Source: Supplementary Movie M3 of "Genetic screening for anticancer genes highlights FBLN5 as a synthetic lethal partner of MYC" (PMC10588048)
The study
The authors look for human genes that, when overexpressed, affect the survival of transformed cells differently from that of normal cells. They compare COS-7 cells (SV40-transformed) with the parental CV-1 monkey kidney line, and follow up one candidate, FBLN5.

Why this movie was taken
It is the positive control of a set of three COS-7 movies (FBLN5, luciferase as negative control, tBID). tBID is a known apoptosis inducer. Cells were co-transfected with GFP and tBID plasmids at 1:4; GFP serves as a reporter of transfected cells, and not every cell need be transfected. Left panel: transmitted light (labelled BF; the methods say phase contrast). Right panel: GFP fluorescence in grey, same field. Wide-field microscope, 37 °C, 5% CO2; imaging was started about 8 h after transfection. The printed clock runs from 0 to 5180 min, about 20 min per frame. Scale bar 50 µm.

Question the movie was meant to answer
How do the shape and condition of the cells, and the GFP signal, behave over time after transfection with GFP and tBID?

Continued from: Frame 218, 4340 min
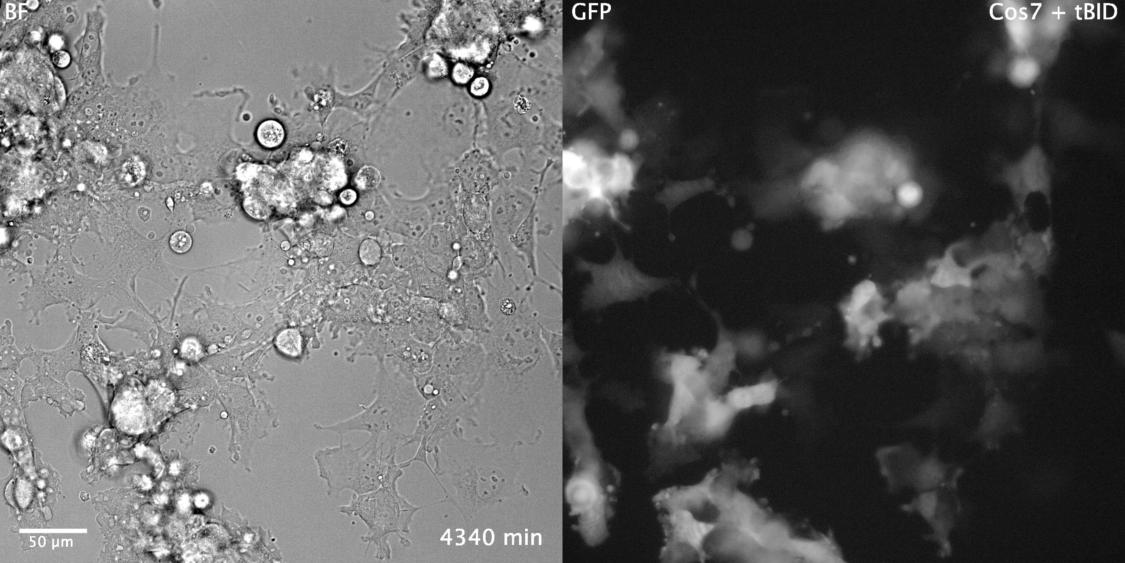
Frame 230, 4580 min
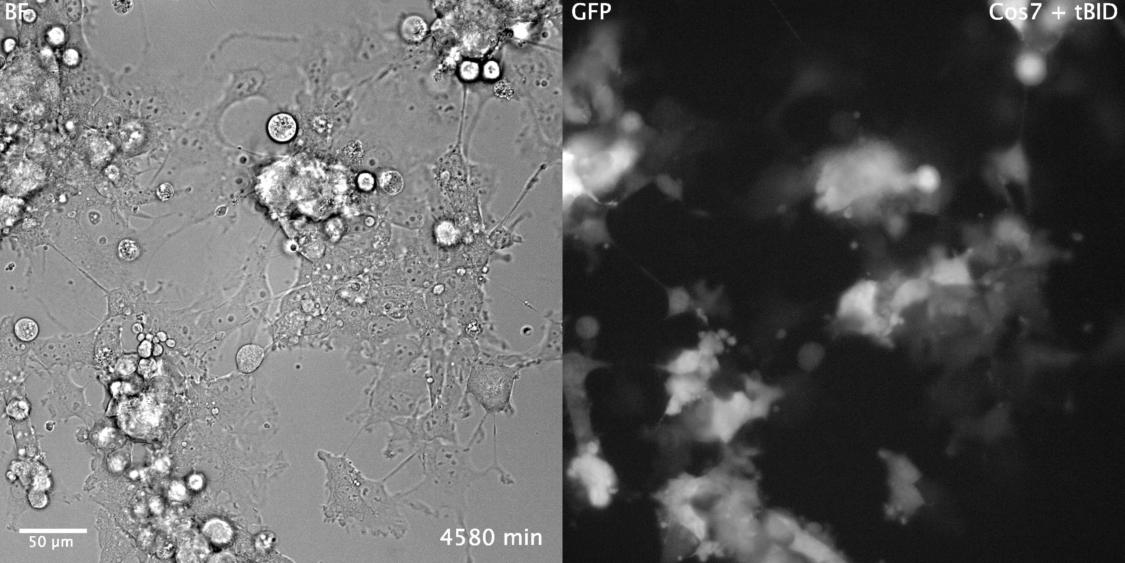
The COS-7 culture again divides and dies side by side. The spread expresser between the left-hand clump and the lower clump pulls into a spindle by 4420 min, is a compact lens by 4460, and by 4480 is two tapering GFP-filled bodies joined end to end. They crawl apart on a thin bridge by 4540 and spread by 4580, fitting mitosis with traction-assisted separation, so this cell probably made no effective tBID. At the left edge, a bright expresser rounds by 4540 min, pinches at 4560 and is two lobes at 4580, probably another division.

At the lower clump, an expresser's smooth upper part turns ragged by 4480–4500 min and breaks into GFP-filled, refractile lobes and beads by 4580. This fits caspase-driven actomyosin blebbing with membranes still sealed, a strong but unproven tBID candidate.

Two isolated GFP-filled spheres end abruptly. The body below the upper clump loses its signal between 4360 and 4380 min, and a sphere above the lower clump loses it between 4520 and 4540, with a GFP-free granular body lying nearby afterward. Both probably ruptured.

The notched, vacuole-bearing expresser stays intact and loses most of its GFP-poor area by about 4480, weakening my early-death suggestion.

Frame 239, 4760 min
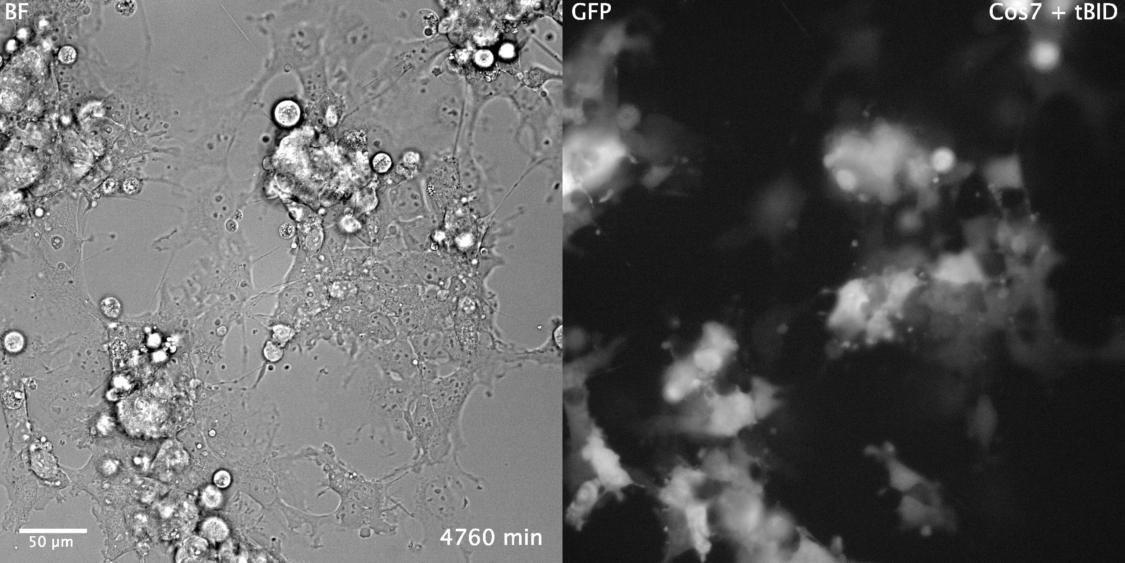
The COS-7 cells again divide and die side by side. At the sheet's right edge, a cell swells into a smooth oval by 4620–4640 min with a bar across its middle, probably the aligned metaphase chromosomes. It splits into two bodies by 4660 and flattens by 4720, so spindle, cytokinesis and re-adhesion all work. Its GFP is faint at most, so it probably makes little tBID.

The pale, faintly GFP-positive sphere below the sheet is also dividing, but slowly. It stays round from about 4620 to 4740 min without clear GFP loss, tethered to the sheet, and by 4760 is two smaller bodies. About two hours round before splitting suggests a delayed mitosis, which could reflect chromosome misalignment or stress.

Higher in the sheet, a refractile sphere breaks into lumps from about 4600 min that stay bright and compact, fitting apoptotic blebbing, though its GFP cannot be separated from neighbours.

At the left edge, two flat GFP-filled cells spread from the cleft pair by 4640 min, confirming division there, while a brighter neighbour stays compact and granular. At the lower clump, refractile GFP-associated lumps persist, merging into fewer, larger bodies rather than visibly respreading.

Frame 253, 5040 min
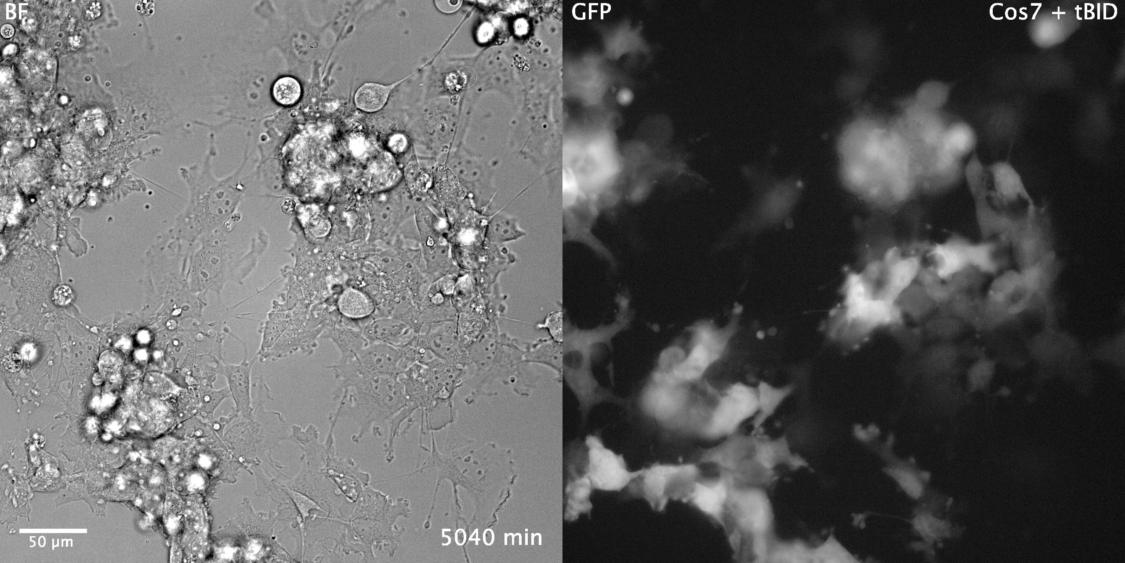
The COS-7 expressers mostly rebuild adhesion and contacts here. The two bodies from the sphere below the sheet flatten by about 4800–4860 min, completing that slow division. The left-edge expressers join cells below the lower clump, so by 5000–5040 min they form a nearly continuous GFP-filled cord.

At the lower clump, GFP-filled cells form an arc and push out a process by 5000 min, with no widespread GFP loss. Yet the rounded, refractile bodies left by the earlier fragmentation are still there at 5040, so the arc may belong to neighbouring cells; recovery of the blebbed cell is not shown.

Two smooth oval cells appear between 5000 and 5040 min, one tethered above the upper clump and one in the sheet, both at most modestly GFP-positive. Rounding this fast within spread areas probably means mitotic entry, though early apoptotic contraction is possible and no cleavage is visible yet.

Beyond the sheet's lower edge, the expressers stay flat and attached, with ruffled margins. The upper one narrows and its processes shift, but there is no blebbing, so this is ordinary shape change in living cells.

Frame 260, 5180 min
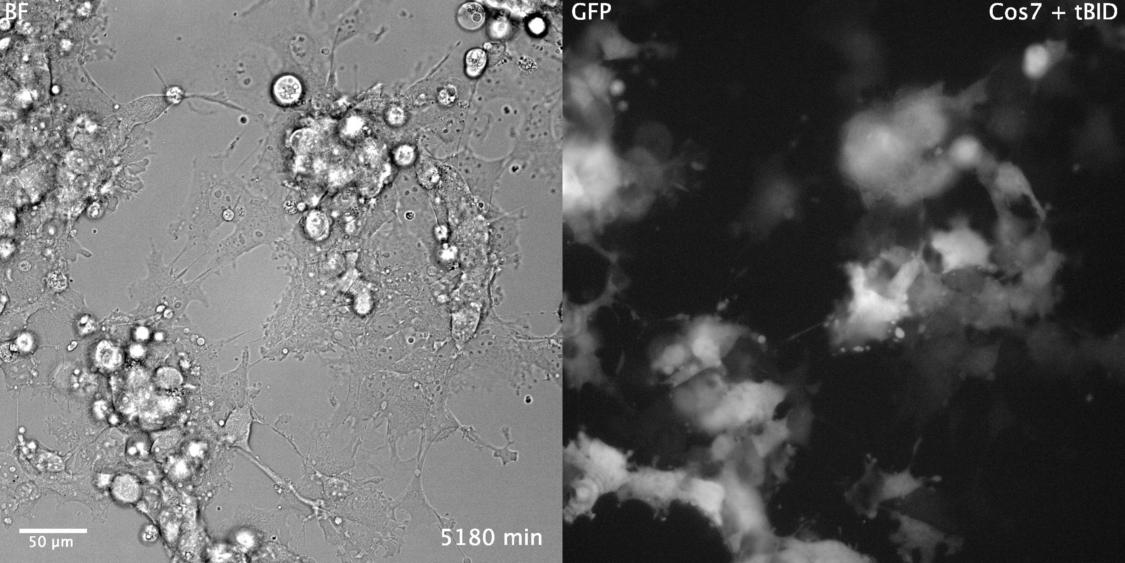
The COS-7 culture ends with division and death still side by side. Both oval cells appear to be mitotic. The tethered one, modestly GFP-positive, is cleft into two lobes at 5100 min; by 5120 these are two elongated bodies, which flatten by 5180. The one in the sheet stays a refractile sphere to 5120 min and at 5140 splits abruptly into two or three bodies, one of which is losing its roundness by 5180. This resembles late, perhaps multipolar, cytokinesis more than progressive blebbing, but the bodies are still refractile, so apoptosis is not excluded.

At the lower clump, two GFP-filled spheres bulge out by 5120 min and separate from it by 5140. Both lose their signal between 5160 and 5180, while a pale, granular body remains nearby. Loss within one frame repeats the earlier ruptures, though detachment is possible.

The isolated expressers beyond the sheet's lower edge stay flat, spiky and GFP-filled. Below the lower clump, a cell with little GFP holds a long, anchored process.

Many expressers therefore outlast this movie, so killing is asynchronous and incomplete; attributing deaths to tBID needs the luciferase control.

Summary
COS-7 cells balance adhesion against actomyosin tension and keep cycling because T antigen disables p53 and Rb. tBID should permeabilise mitochondria through BAX/BAK and activate caspases, tipping cells toward rounding, blebbing and death. The cells began mostly attached, as a GFP-negative network (0 min), and were already dividing (40–120 min). By 660 min they had partly drawn into clumps, while some neighbours flattened into a sheet by 1320 min. GFP appeared faintly at about 1000–1100 min and climbed from about 1440 min, so expression was late but sustained.

The expressers then diverged. Some rounded and blebbed (1880–1940, 2340–2460, 3740–3840 min). Isolated spheres held GFP for hours, then lost it, mostly within one 20-min frame, leaving granular ghosts (2720–2740, 4160–4180, 4520–4540 min), probably through membrane rupture. Others divided and respread (1760–1800, 2720–2960, 3460–3660, 4120–4160, 4460–4580 min), so much of the transient rounding was mitotic. At 5180 min, refractile clumps and spheres lie among spread, GFP-filled cells. Death was asynchronous and incomplete, in a population that kept dividing and making protein.

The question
Partly. Cell shape goes from a spread network to compact clumps with many refractile spheres, alongside a persisting sheet (0, 2640, 3640, 5180 min). GFP goes from undetectable to bright and widespread, although individual cells lose it abruptly. Several GFP-positive cells show apoptosis-like contraction and blebbing with GFP retained, then late leakage.

The luciferase movie gives some context. Its cells stay flatter: bright refractile material covers about 1% of that field, against about 3–4% here after 2400 min, and its GFP is visible within about 2 h rather than 16–17 h. It too forms some clumps. This supports a tBID effect, but compares one field each, with possible differences in focus, density and display.

The movie does not show uniform or rapid killing of GFP-positive cells, and GFP does not report tBID dose. Some GFP-negative cells also die, and clumps hide individual cells. Without a caspase or mitochondrial marker, single deaths cannot be assigned to tBID.

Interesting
First, GFP-positive cells divide. They may have received or made too little tBID, or resist it; strong early expressers may have died before GFP was detectable, which would also fit the late GFP. Division is clear, the reason is not. A tBID–2A–GFP construct, or tagged tBID with a cytochrome c reporter, would relate dose to fate in single cells.

Second, swollen spheres stay sealed for hours, up to about 12 h, then lose GFP between one or two frames. Rupture is likely. It could be secondary necrosis or, more speculatively, caspase-3-cleaved gasdermin E forming pores. Propidium iodide with a caspase-3 sensor would order the events; gasdermin E knockout and a caspase inhibitor would separate the routes.

Third, some mitoses look faulty. A GFP-negative sphere split into three bodies at 1740 min, and the largest blebbed at 2320–2360 min; other cells stayed round for about two hours before splitting. p53 loss makes multipolar mitosis commoner in other cells (PMC3208627), so part of the death may be mitotic failure rather than tBID. A histone reporter in tBID and luciferase cells would separate the two.

